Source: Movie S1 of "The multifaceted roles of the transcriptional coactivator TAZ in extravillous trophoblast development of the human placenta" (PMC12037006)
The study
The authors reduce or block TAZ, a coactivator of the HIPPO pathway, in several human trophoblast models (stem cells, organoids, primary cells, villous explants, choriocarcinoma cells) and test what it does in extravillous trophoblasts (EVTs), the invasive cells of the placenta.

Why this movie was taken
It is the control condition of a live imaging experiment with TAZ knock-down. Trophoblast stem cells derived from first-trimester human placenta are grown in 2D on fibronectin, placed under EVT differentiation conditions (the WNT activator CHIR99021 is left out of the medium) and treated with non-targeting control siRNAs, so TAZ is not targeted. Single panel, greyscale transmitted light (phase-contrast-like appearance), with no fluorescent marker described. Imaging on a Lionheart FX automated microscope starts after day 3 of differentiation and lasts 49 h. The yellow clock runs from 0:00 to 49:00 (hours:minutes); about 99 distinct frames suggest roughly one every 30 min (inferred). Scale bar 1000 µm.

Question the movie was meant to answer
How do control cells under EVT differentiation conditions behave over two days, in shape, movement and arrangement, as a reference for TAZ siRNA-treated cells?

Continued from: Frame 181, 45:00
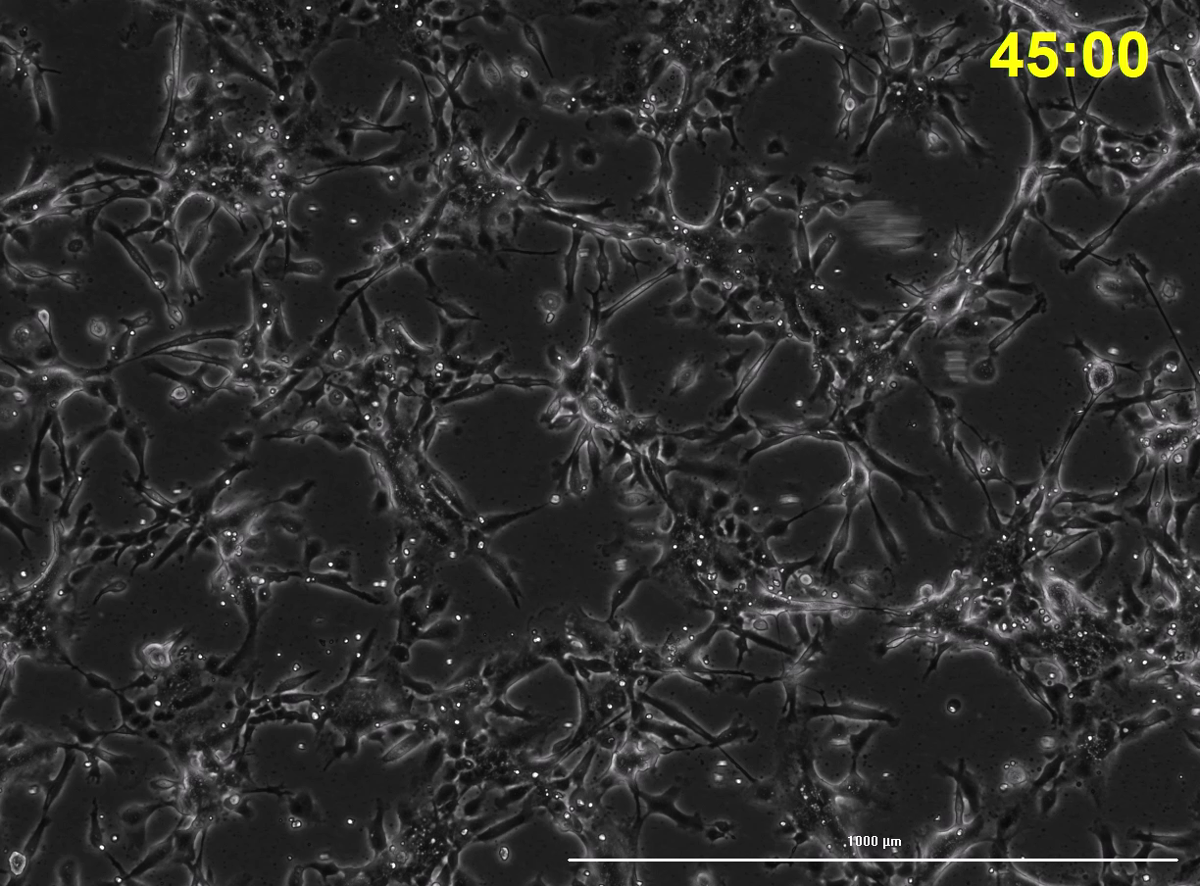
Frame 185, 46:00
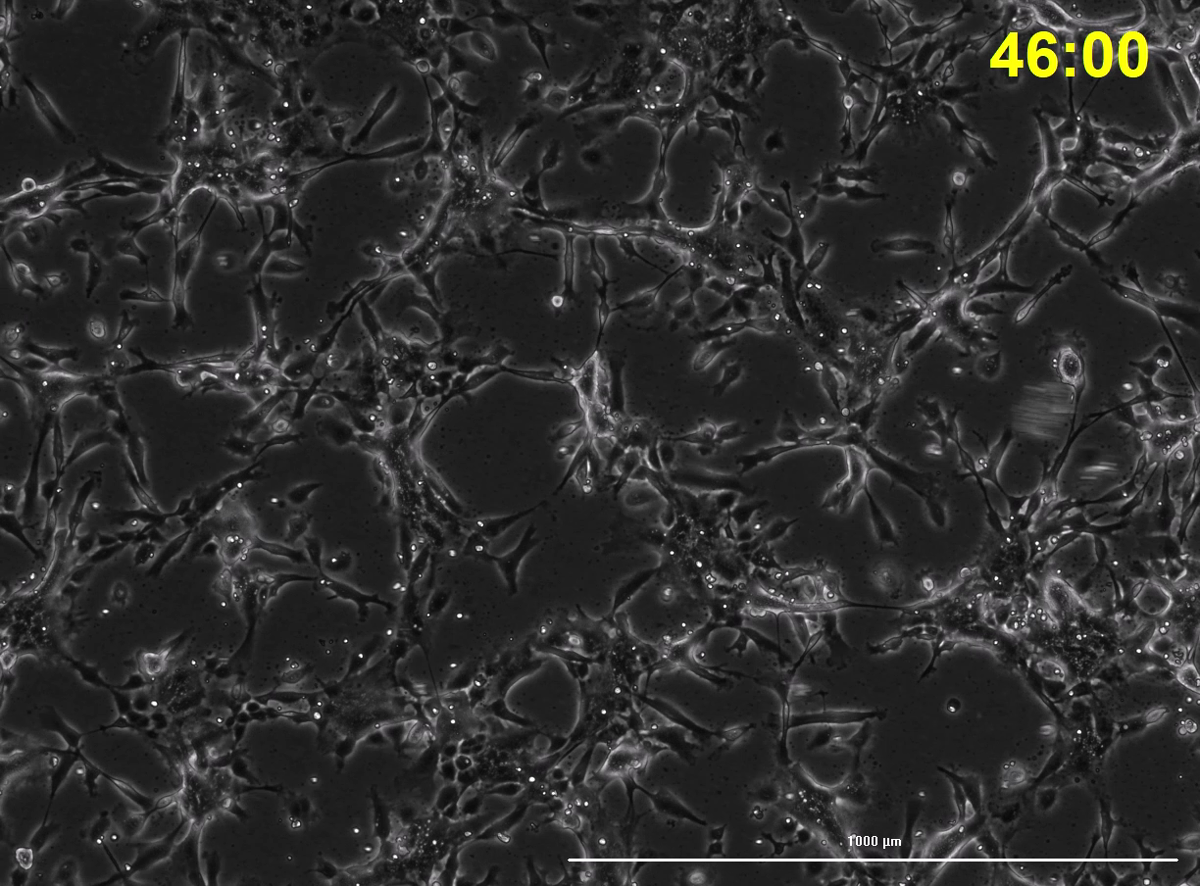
The trophoblasts migrate individually while their shared nodes contract, and one spindle completes a crawling step in full. Beside the bright-edged node on the right, this cell advances its broad tip by roughly 65 µm in an hour, stretching to about 155 µm at 45:30 while its narrow rear stays joined to a round cell. By 46:00 the rear has let go and caught up by about 75 µm, leaving the cell about 110 µm long and apparently free of neighbours. Leading protrusion with rear release, presumably through integrin turnover on fibronectin, fits self-driven motility as expected of EVTs.

The node itself tightens into a compact body with sharp, bright edges by 45:30, and the central star node does the same by 46:00. Below it, the fan node's lower arms shorten, the leftmost by more than half once its far grip is lost by 46:00, probably through actomyosin retraction.

The tethered body keeps its upper arms at 45:30, but by 46:00 these have withdrawn or been lost and it sits about 50 µm to one side, rounded again. Its re-spreading was therefore temporary, and the upper anchorage weaker than I suggested. Migration still has no shared direction.

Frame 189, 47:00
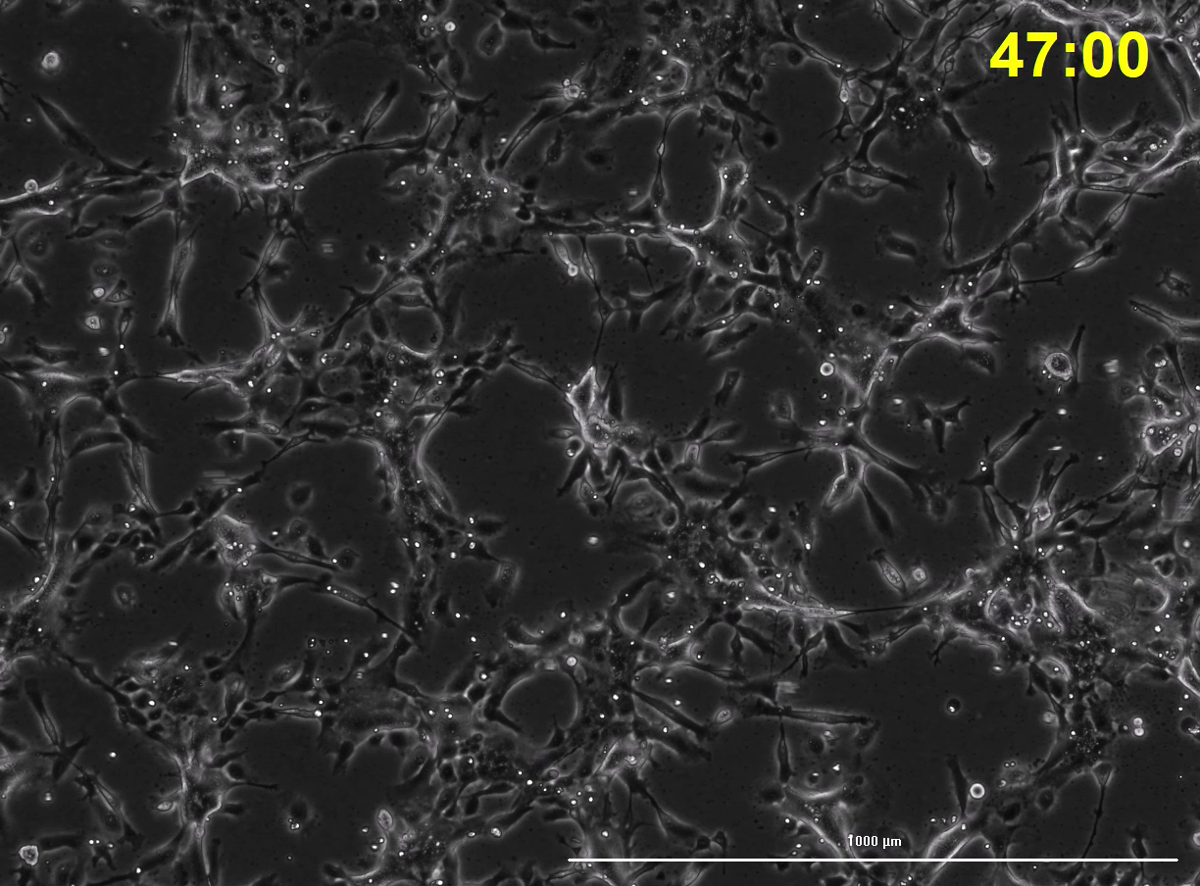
The trophoblasts sever several long links at once, and cells that separate soon re-polarise or find new partners. The tethered body loses its connection to the lower group by 46:30. The tether's lower part shortens to stubby spindles by 47:00, but the body stays in place with a slim spindle cell beside it. Its lack of recoil suggests a local grip on fibronectin, so calling its anchorage weak at 46:00 went too far.

Nearby, a cell joined to the same group by a roughly 150 µm process detaches by 46:30, draws in its tail and becomes an isolated, three-armed cell by 47:00, probably re-spreading after rear release. The diagonal strand at upper right also parts by 46:30, and the gap persists, as expected when adhesions yield under actomyosin tension.

The free spindle advances about 90 µm, but an arm from the node reaches it and seems to join by 47:00. Its independence was brief; movement remains undirected.

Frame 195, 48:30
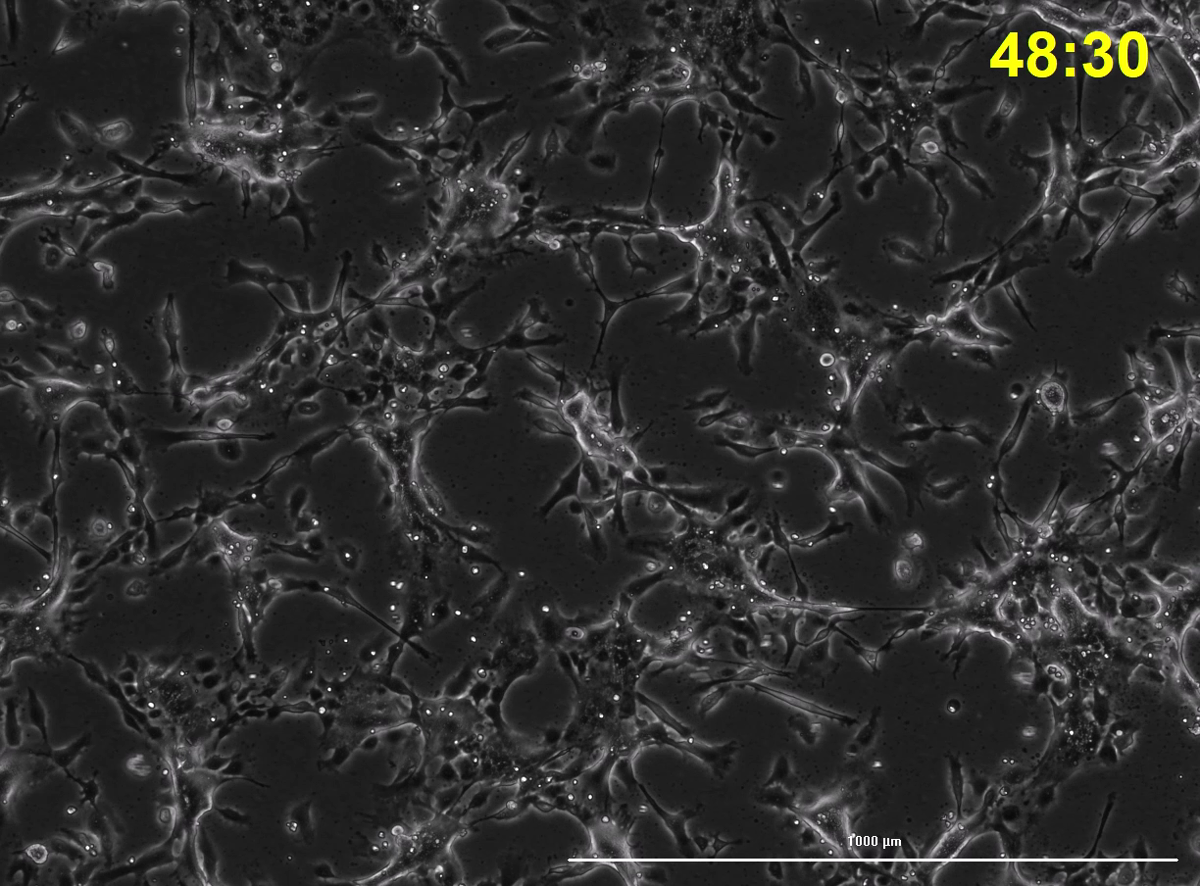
The trophoblasts replace one lost connection while breaking others, so adhesion stays reversible late in the movie. On the right, the tether's own remnant stays short, but a neighbouring spindle of the lower group lengthens instead. By 47:30 it extends up the gap, and its tip reaches the rounded body's edge by 48:00, staying beside it at 48:30. The body itself drifts about 50 µm toward the lower group from 47:00 to 48:30, with a thin process behind and a flat, spread edge ahead by 48:30. It is therefore probably crawling, or being pulled while partly attached, and its grip is not fixed. A cell from the right-hand cluster also extends to it, so protruding cells may be using it as an attachment point.

The arm that seemed to capture the free spindle has separated by 47:30, so that join was only a brief contact. The isolated three-armed cell becomes a narrow, bipolar shape, about 110 µm long by 48:00, probably by concentrating protrusion at two ends; at 48:30 it may comprise two cells.

At upper left, a tightening node loses its downward strands and a wide bare gap opens, consistent with actomyosin tension overcoming weak links. A lower-right spindle seems to round up by 48:30; division, detachment or death remain possible. Migration is still undirected.

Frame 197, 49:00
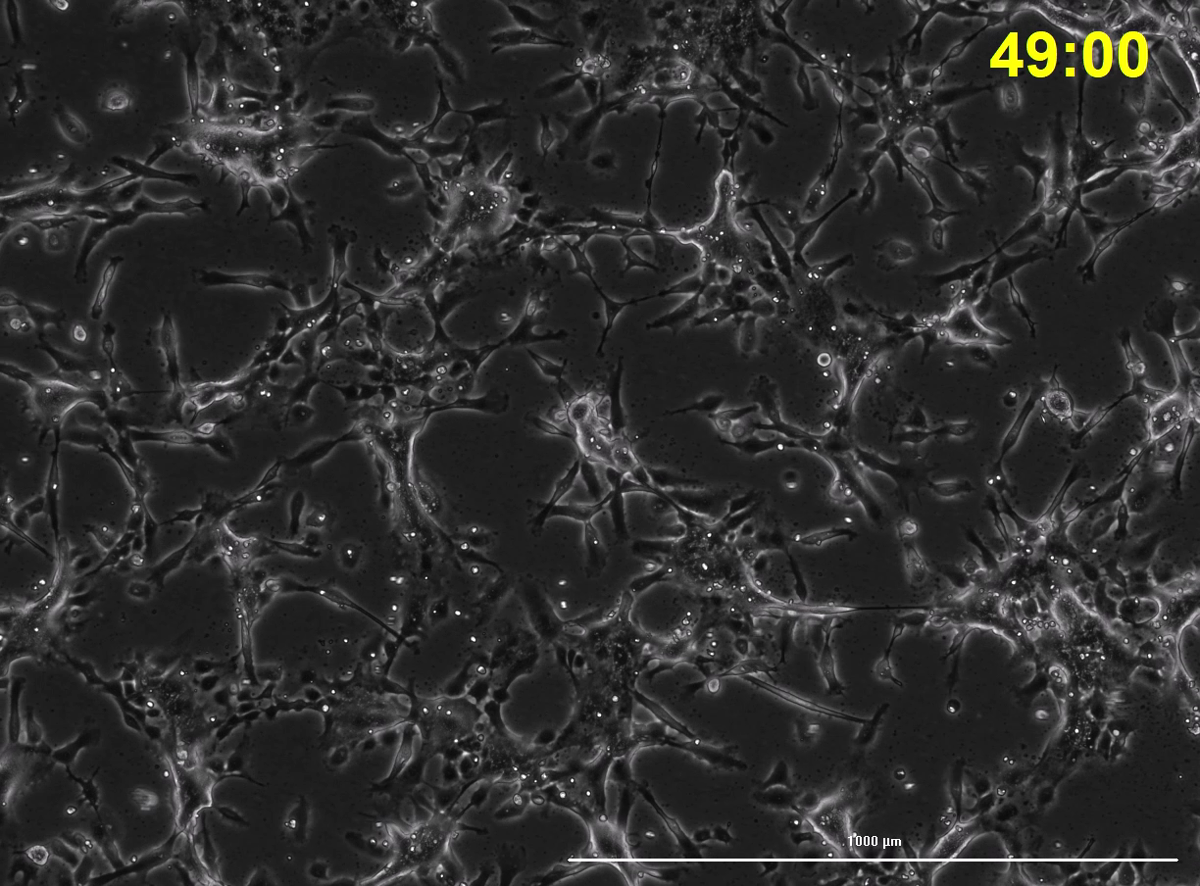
The trophoblasts finish the movie still crawling, stretching and letting go, with no sign of settling into a stable layer. At the edge of the left-central cluster, one cell advances its broad tip about 45 µm, loses the thin tail that joined it to the cluster, and straightens into a spindle. Beside it, a pointed process pushes about 40 µm into the open gap and gains a fan-like end, as expected of actin-driven protrusion gripping fibronectin. Farther left, a compact, curled cell stretches to roughly 100 µm, so rounding there was reversible, while a horizontal spindle below the cluster draws in its right end. The lower-right spindle that had rounded at 48:30 is elongating again, which makes death less likely.

Over 49 h, these control cells have gone from mostly compact islands to a mesenchymal-looking network whose nodes and links keep turning over, without a shared direction, while bare fibronectin between them has increased. This fits EVT differentiation with retained, reversible cell contacts. Without markers, identity remains inferred, and TAZ's contribution can only be judged against the knock-down.

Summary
Trophoblast stem cells released from added WNT stimulation gave up a mostly epithelial arrangement for a mobile, mesenchymal-looking network. At 0:00 most were compact, polygonal cells in islands and cords. Neighbours were shifting by 6:30, spindle shapes had become a population trend by 13:00, and cells linked groups across bare fibronectin by about 18:30. Elongation rose across the whole field, with the upper right modestly ahead near 19:30 and other regions level by about 25:30. From about 22:30, cells gathered into bundles and nodes, re-spread from them, and made and lost links, often within 30 min to 2 h. Single cells showed leading protrusion and rear release (32:00, 35:00, 46:00). Two crossed the central gap in opposite directions (33:00–36:30), one at roughly 60 µm an hour, and another lost both its anchors, then crawled on to re-attach (41:00–44:30). By 45:00–49:00, thick clusters and radiating spindles framed wide bare spaces. The likely mechanism is actin protrusion and integrin grip on fibronectin working against actomyosin contraction, with weakened but retained cell-cell contacts coordinating neighbours. These molecular steps are inferred from shape and movement. No shared direction emerged.

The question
The movie answers the descriptive question clearly, but the wider one only partly. Control cells elongate (compare 0:00 with 29:00), crawl locally without a common direction (32:00–36:30, 46:00–47:00), and rearrange from islands into a changing network of nodes, strands and gaps (37:30, 45:00, 49:00). Average local motion rises from about 4–5 to nearly 9 µm an hour, with little net drift, and bare area grows, mostly after about 36:00. In the paper's TAZ siRNA movie, the cells elongate to a similar degree, but by the same measures motion stays near 3–4 µm an hour and bare area shrinks by the end. That points to reduced late movement and network opening more than to a failure to elongate, but it compares one field per condition. The control movie alone does not prove EVT identity, since no marker is shown, nor test invasion, since the cells crawl on a flat surface. Replicate fields and single-cell tracking would be needed.

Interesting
1. Clusters tighten and re-spread while gaps widen (25:30–49:00). The cells may act as a contractile collective, balancing cohesion against matrix grip. I am fairly confident of the pattern, less of its cause; cell loss could also widen gaps. Nuclear tracking, traction force microscopy and low-dose ROCK or myosin inhibition would separate these.

2. Links form on contact, and some persist while others fail quickly (37:30–39:00, 47:00–48:30), and two cells that meet in a gap can pass without visibly stopping (34:00–35:30). Cells may retain adhesive junctions whose lifetime limits dispersal. I am confident that links turn over, but unsure which adhesions hold them, and some joins may be mere overlap. Live cadherin and integrin-adhesion reporters, with cadherin blocking, could test this.

3. Differentiation looks uneven from cell to cell: compact islands persist beside long spindles at 19:30–25:30, and a very flat, granular area with several nucleus-like centres lies right of centre. Local crowding, unequal differentiation, polyploidy or fusion could explain this. I am confident of the mixture but unsure of its cause. HLA-G, cell-cycle and membrane reporters with a nuclear stain, followed in the same cells at controlled density, would distinguish them.

